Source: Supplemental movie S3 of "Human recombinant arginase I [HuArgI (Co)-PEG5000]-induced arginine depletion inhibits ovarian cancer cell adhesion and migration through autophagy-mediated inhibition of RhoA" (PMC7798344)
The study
The authors treat cultured human ovarian cancer cells with HuArgI (Co)-PEG5000 (hArgI), a pegylated recombinant human arginase I that breaks down arginine in the medium, and test how arginine depletion bears on cell movement and adhesion.

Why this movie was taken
It is the dose series of the random motility assay in SKOV3 cells. Four separate fields are side by side; per the caption, left to right: untreated control, hArgI at one third of the IC50, hArgI at the IC50 (about 100 pM), and hArgI at 10^-8 M. The methods describe 72 h of treatment before imaging. Phase contrast, no fluorescent marker, 20X objective, 37 °C and 5% CO2, cells in medium with serum. One frame per minute for 2 h (120 frames). The frames seen carry no printed labels, clock or scale bar, so panel identity rests on the caption and file order.

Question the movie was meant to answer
How do the cells look and move over 2 h at each arginase dose, and do the panels differ?

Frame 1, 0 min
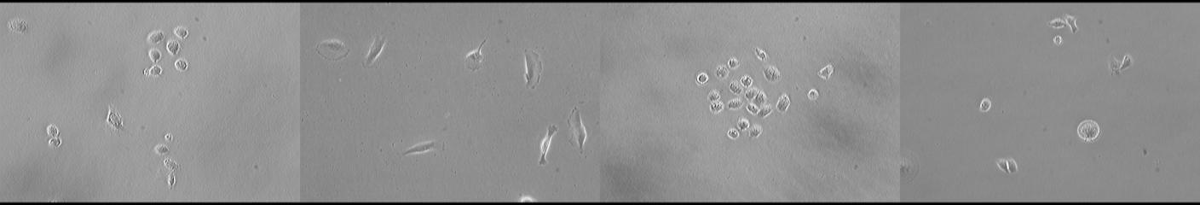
SKOV3 ovarian cancer cells crawl singly or in loose groups: actin polymerisation pushes out a leading edge, integrin adhesions grip the substrate, and myosin contraction pulls the rear forward. The pegylated arginase converts extracellular arginine to ornithine and urea. SKOV3 lack ornithine transcarbamylase, so they depend on outside arginine, yet much of the population survives days of starvation [PMC4058691]. In glioblastoma cells, arginine starvation slows crawling, thins out adhesions and removes wide lamellipodia [PMC4282698]. After 72 h of treatment, the movie catches established depletion rather than its onset, and asks whether protrusion, adhesion and displacement fall with dose.

The populations already differ, though not in a simple dose order. Control cells are mostly compact and oval, in small groups, with one angular cell and one broad, faint cell at the field edge; untreated SKOV3 in the study's companion fields are far more spread, so this control is unusually compact. At one third of the IC50, cells are sparse and well spread, many drawn into spindles with tapered ends, which implies firm adhesion and polarity. At the IC50, about twenty compact cells form a loose colony. At the highest dose, few cells remain in view: a small oval cell with a bright phase rim, probably weakly spread, a large disc-like cell, and a few small pairs or clumps. Sparse fields could reflect cell loss or simply field choice, and motility cannot be judged yet.

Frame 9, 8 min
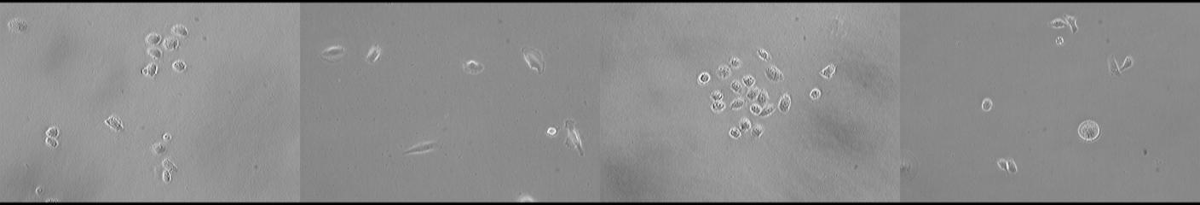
At one third of the IC50, cells are rapidly pulling in their extensions, as expected when myosin tension overcomes the adhesions at their ends. One cell loses its thin tail within a minute, by 2 min; a broad cell on the other side of the field shortens between 2 and 3 min, and another broad cell draws up its lower end by 5 min. Between 5 and 6 min a spindle gives way to a small, bright, round body near its former upper end, most likely the same cell recoiling after its lower anchor let go. Mitotic rounding usually takes longer. Six of the seven cells fully in view shorten, and only one spindle stays clearly elongated.

My earlier inference of firm adhesion from the spread shape now looks too strong: these anchors can fail within minutes. Because several separated cells shorten together, a shared trigger such as a temperature or medium change is plausible, so arginine depletion cannot be assumed to be the cause.

The angular control cell becomes more compact, whereas the IC50 colony and the disc-like cell at the highest dose barely change.

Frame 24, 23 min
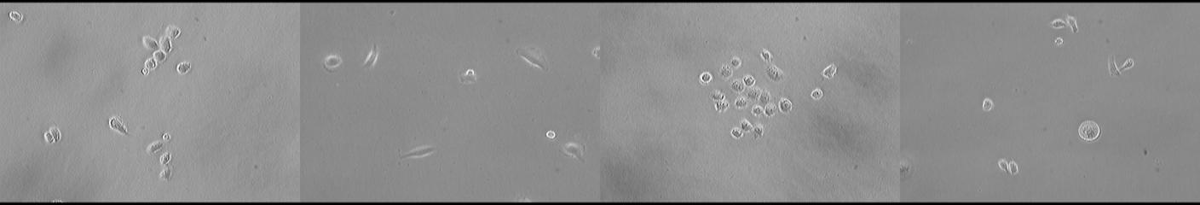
Control cells are now visibly changing shape and moving relative to one another. The broad, faint cell at the field edge gathers itself into a small bright-rimmed ring, mostly between 16 and 20 min, so abrupt loss of spreading also happens without arginase. Cells in the upper group draw together into a tight cluster and several lengthen, while the angular cell becomes a tapered teardrop, suggesting renewed front-rear polarity. The pair swings from end-to-end to side-by-side, probably held by cell-cell contacts, though crawling could bring cells together without strong adhesion.

At one third of the IC50, cells keep remodelling, but out of step. One oval cell rounds between 10 and 14 min, and a long cell near the small round body shortens within a minute at 13 to 14 min, just as the whole field jumps slightly, so a mechanical nudge could have freed its end. A broad cell does the opposite: by 23 min it has lengthened into a half-moon, with one straight edge and a thin sheet fanning out opposite it, probably an actin-driven lamellipodium. This staggered timing, with gain as well as loss of spreading, weakens my shared-trigger idea and favours each cell's own adhesion-contraction cycle. The small round body has not respread.

IC50 cells adjust their outlines but largely hold their places. At the highest dose, the oval and disc-like cells stay put, and one pair merely tilts. Slower motility at these doses is plausible, but crowding and few cells limit the comparison.

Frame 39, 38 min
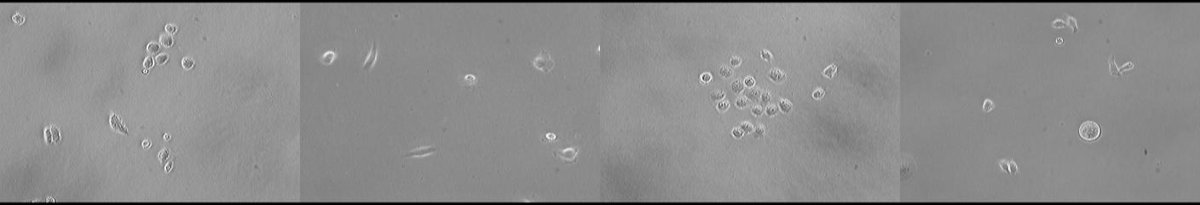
Control cells are loosening the cluster I described at 23 min. The upper group's elongated members round up and gaps open between them. One oval cell beside the lower chain also rounds, its area roughly halving between 27 and 35 min while its centre shifts by less than a body length away from the chain, then stops; this looks more like recoil toward its outer end than crawling. The group's contacts are therefore transient, so my suggestion that cell-cell contacts drew the group together needs tempering. The teardrop cell stays tapered, with a thin fibre trailing from its point, and barely advances.

At one third of the IC50, the half-moon cell keeps its thin sheet until about 30 min, then loses it, collapses into a compact body between 31 and 33 min, and broadens again by 36 to 38 min. A fast recoil with immediate respreading suggests that one anchor failed under tension while actin-driven protrusion stayed intact, arguing against mitosis or death. Its lower neighbour loses its tail by 25 min, stretches sideways, then shortens. Much of this is shape change with little net travel.

IC50 cells hold position. At the highest dose, the lower pair presses closer while the oval and disc-like cells stay put.

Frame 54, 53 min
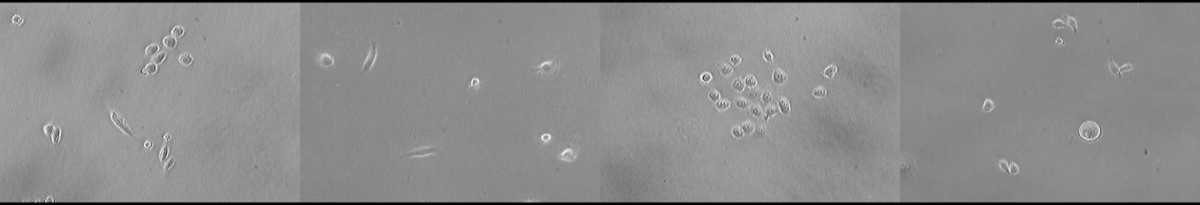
The control teardrop cell is stretching at both ends. A faint protrusion grows outward from its broad upper end from about 38 to 43 min onward, while the tapered end lengthens more slowly toward the small round cell, so its body becomes longer and narrower with its centre almost fixed. Actin-driven extension at the broad end against an anchored thin end would produce this without net crawling, and suggests, without proving, that the broad end is the front. The small round cell has stopped travelling and stays round. The upper group lengthens again and shifts into a looser diagonal file, so these cells keep rearranging.

At one third of the IC50, spreading and contraction remain unsynchronised. The upper oval cell tightens into a compact, bright ring by about 43 min, then begins to broaden and its rim dims by 53 min, so contraction is again followed by respreading. The central cell contracts into a small round body with only a thin skirt, and the broad upper cell changes outline around a compact body. The previously recoiled body drifts slightly but does not respread.

IC50 cells make small adjustments within a stable colony. At the highest dose, the lower pair tilts and opens, so its earlier closeness was transient; the V-shaped pair stays joined. Shape dynamics therefore persist there, with little displacement.

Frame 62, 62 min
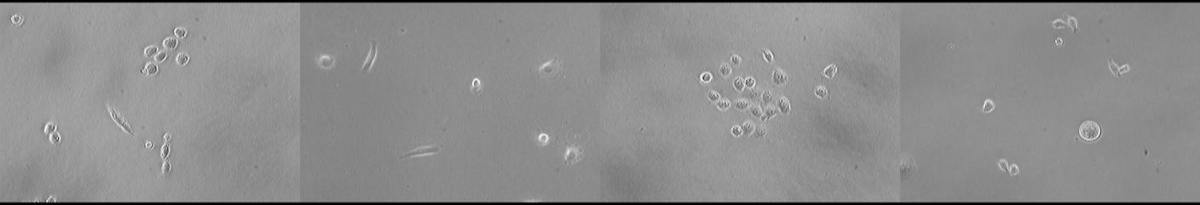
The control teardrop cell now shows which way it is polarised. Its upper end narrows and pushes outward while the tapered end shortens slightly from about 58 min, leaving a thin fibre that still reaches toward the small round cell, so over these minutes the thin end behaves as a tail. Actin-driven protrusion at the far end, with myosin pulling the rear in, would give this modest advance. The neighbouring pair swings from side-by-side to nearly end-to-end, and the lower chain straightens into a file; both remain close together while repositioning.

At one third of the IC50, the lower broad cell spreads and its edge becomes irregular, probably through renewed protrusion. The central contracted cell lengthens slightly, hinting at early respreading. The recoiled body keeps its round outline but widens by about a third between 53 and 59 min, which may be the first sign that it is spreading again.

IC50 cells only nudge one another. At the highest dose, the oval cell shifts its corner into a teardrop outline without travelling, so its cortex remains active even though productive crawling is not evident.

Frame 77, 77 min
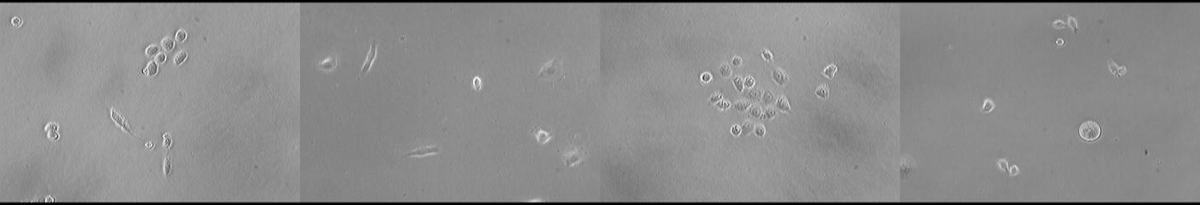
At one third of the IC50, the small round body that had stayed contracted since about 6 min is respreading. Its ring opens on one side from about 64 min and draws out into a three-cornered outline by 72 to 77 min, as renewed protrusion and adhesion at separate points would produce; it is still bright, so its body remains thick and the spreading partial. No second daughter appears, so recoil with slow recovery fits better than mitosis or death. Its broad neighbour first contracts, then flattens, while the upper oval cell flattens further, its bright halo shrinking to one side of a faint, round outline.

Control cells keep repositioning. The left pair packs into a tight doublet, and in the lower chain two cells press together or overlap while the lowest lengthens into a separate spindle. The teardrop cell's upper end draws back and blunts, so the advance I inferred at 62 min was not sustained.

IC50 cells hold place, though a few taper. At the highest dose, one partner of the V-shaped pair shortens against the other by about 69 to 72 min without separating. Contraction and cell-cell attachment thus persist there, but travel remains minimal.

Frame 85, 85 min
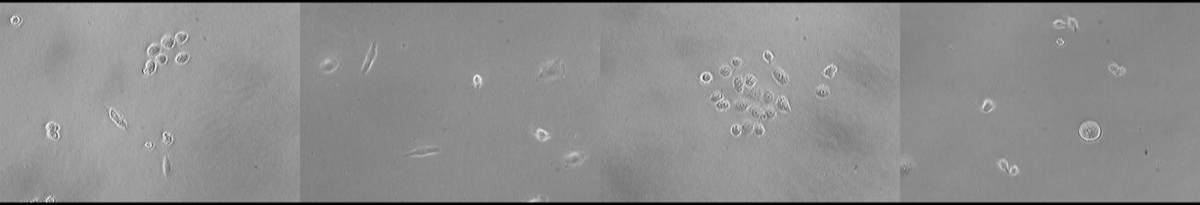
The control teardrop cell is pulling in its thin lower end while the upper end stays almost fixed. The tail is still extended at 80 to 81 min but largely withdrawn by 82 to 84 min, leaving a shorter cell. Myosin contraction combined with weakening rear adhesions would do this, and it supports the tail identity I proposed at 62 min, but without a matching advance at the front it yields little travel. In the upper group, the lowest cell keeps a blunt protrusion on its free side while its body narrows, so it extends an edge without leaving its neighbours.

At one third of the IC50, the broad upper cell spreads further, its edge becoming more irregular, while the bright three-cornered cell below it, the one that had recoiled and partly respread, blunts its corners slightly. Opposite shape changes in the same field again favour cell-by-cell adhesion and contraction cycles.

IC50 cells hold their places. At the highest dose, the V-shaped pair contracts further: between 78 and 84 min the partner that had kept its pointed extensions pulls them in, leaving two rounded cells pressed together. The oval and disc-like cells stay put. The cells there can still shorten by half without travelling, but so little travel in the control over these 8 min makes this interval weak evidence for a dose effect.

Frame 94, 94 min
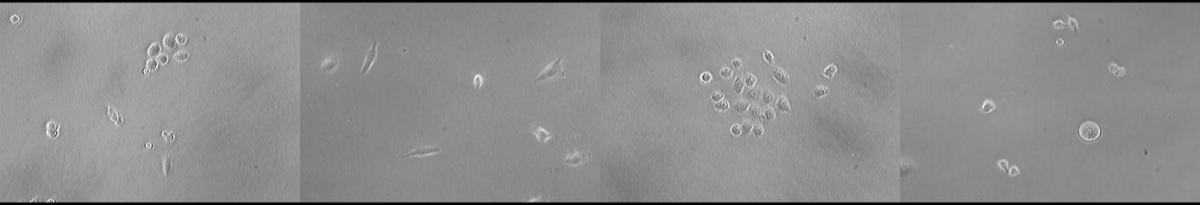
At one third of the IC50, the broad upper cell is repolarising: its flat, irregular outline sharpens from about 87 min into a triangle and reaches a tapered, spindle-like shape by 94 min. Myosin drawing in the sides while adhesions hold the ends would produce this with little travel, so the spreading I noted at 85 min was one phase of a cycle. The bright three-cornered cell below regains pointed corners, probably by re-extending, while the central contracted cell stays compact and bright, so the early respreading I suspected at 62 min has not followed.

The control teardrop cell now withdraws its rear faster than before, and from about 91 min its front edges forward too, so the body begins to move away from the small round cell; its outline turns lumpy, perhaps from blebs or ruffles. In the upper group, the lowest right cell flattens into an oval, and the upper cell of the lower chain becomes two-lobed, perhaps the two overlapping cells beginning to part.

At the IC50, an outlying cell flattens and tilts while the colony holds. At the highest dose, the V-shaped pair stays drawn in and the others stay put with only slight outline changes, but one moving control cell still makes a dose effect hard to judge.

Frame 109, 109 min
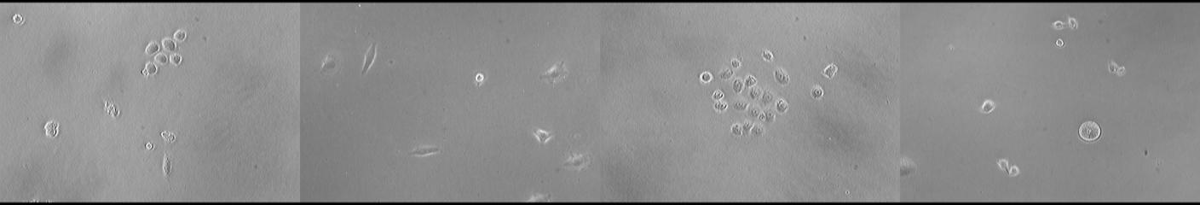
At the highest dose, the upper-left partner of the V-shaped pair is extending again after having pulled in its points by 85 min. A faint, pointed extension grows from its free side, away from its neighbour, from about 97 min, and the cell flattens and loses its bright outline there by 104 to 109 min. Actin-driven spreading would produce this. The cells stay joined and the pair barely shifts, so this dose does not abolish a cycle of contraction and protrusion, even though little travel follows.

The control teardrop cell, by contrast, travels: its front advances and its rear follows, carrying the lumpy body by about a third of its length away from the small round cell. Other control cells in the upper group space out and round.

At one third of the IC50, the broad upper cell abandons its spindle shape by about 96 min, shortening into an irregular, flattened body, so the polarity it gained at 94 min was brief. The central contracted cell draws in its short tapered side and is almost fully round by 107 to 109 min, with only a last stub left, probably the withdrawal of a remaining attachment.

At the IC50, an outlying cell flattens, then rounds by 104 min, edging slightly toward the colony.

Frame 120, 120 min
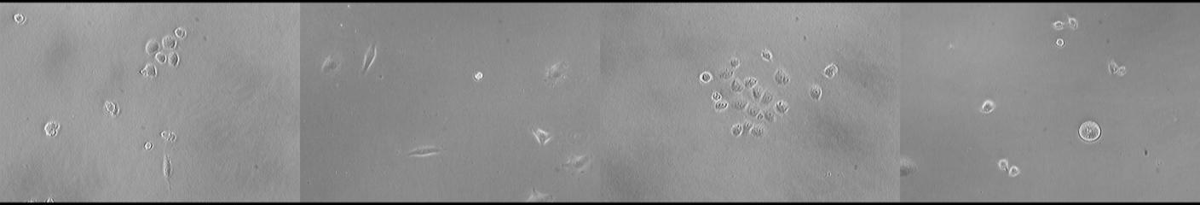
At one third of the IC50, the central cell withdraws its last stub by about 110 min and then changes further: its ring-like profile with a dark centre gives way to a smaller, bright, compact body from about 113 to 115 min. Continued cortical contraction with little remaining adhesion would explain this, but shrinkage of a dying cell or lifting out of focus would look similar, so withdrawal of a last attachment may not be the whole story. The broad upper cell stays flat and irregular and grows fainter, as expected of a thin cell, though its outline no longer widens. The spindles hold their shape.

The control teardrop cell slows and draws into a compact oval by 118 to 120 min. In the upper group, one cell flattens and loses its bright rim.

At the IC50, the outlying cell that had rounded flattens again while the colony holds. At the highest dose, the V-shaped pair keeps its protrusion without travelling. Over 2 h, shape change persists at every dose, but displacement falls: in half an hour a cell shifts by a median of about 0.3 of a rounded cell's diameter in the control and 0.3 to 0.4 at one third of the IC50, against about 0.17 at the IC50 and 0.1 at the highest dose. Single fields and an unusually compact control keep that tentative.

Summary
SKOV3 cells crawl by coupling actin-driven protrusion, integrin adhesion and myosin contraction of the rear. Arginase removes extracellular arginine, and after 72 h the movie samples an established state, not its onset. Control cells kept repositioning: the upper group tightened by 23 min and loosened by 38 min, while two cells abruptly rounded (16 to 20 and 27 to 35 min) and never respread. The angular cell became a teardrop, stretched at both ends by 62 min, withdrew its tail by 84 min, then moved about half a body length before becoming oval. At one third of the IC50, spread cells recoiled within minutes, especially in the first 8 min. Later cycles ran out of step: a half-moon cell lost its thin sheet, collapsed and broadened again at 30 to 38 min, a recoiled cell partly respread from about 60 to 77 min, and the central cell ended as a bright, compact body. IC50 cells adjusted outlines within a stable colony. At the highest dose, cells barely travelled, yet the V-shaped pair contracted by 85 min and one partner re-extended from about 97 min. Cycles of protrusion and contraction thus persisted, mostly without productive crawling.

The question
The movie answers partly. The fields differ: control cells are mostly compact but change neighbours (0, 38, 94 min); one-third-IC50 cells are sparse, spread or spindle-shaped and remodel most (0, 38, 120 min); IC50 cells stay in a colony with small shifts; highest-dose cells are few and nearly stationary (0 versus 120 min). Median displacement over 30 min is about 0.3 of a rounded cell's diameter in the control, 0.3 to 0.4 at one third of the IC50, 0.17 at the IC50 and 0.1 at the highest dose. That fits reduced motility at the two higher doses and little or none at the lowest; arginine starvation also slows glioblastoma cells [PMC4282698]. However, shape does not follow dose order, and this control is atypical: untreated SKOV3 in the companion movies are well spread with broad lamellipodia. Each dose has one field with different density, and crowding, field choice or an early disturbance could contribute. Tracking many cells in replicate fields is needed.

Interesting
1. Shape change is uncoupled from travel. At one third of the IC50, cells recoil and respread almost in place, and at the highest dose a pair contracts and re-extends without moving, perhaps because adhesions are unstable or polarity is brief. The uncoupling is fairly clear; an arginine cause is uncertain, since most control cells also change shape more than they travel. Imaging paxillin and actin, with arginine restored or an inactive enzyme as controls, would test it.

2. The highest-dose field holds a large disc-like cell that stays round and in place for 2 h. It could be a polyploid or senescent cell, one held in mitosis, or simply a weakly attached large cell. Confidence is low from one cell; DNA, phospho-histone H3 and senescence staining across doses would separate these.

3. Rounding has different outcomes. At one third of the IC50 the central cell condenses into a bright body from about 113 min, whereas another rounded cell begins to respread after roughly an hour. Two untreated cells also rounded and stayed round, so rounding alone does not report arginase. Starved SKOV3 showed no PARP cleavage in other work [PMC4058691], so apoptosis is not the default reading. The contrast is clear, the death reading uncertain; longer imaging with a caspase reporter and a membrane-permeability dye would test it.

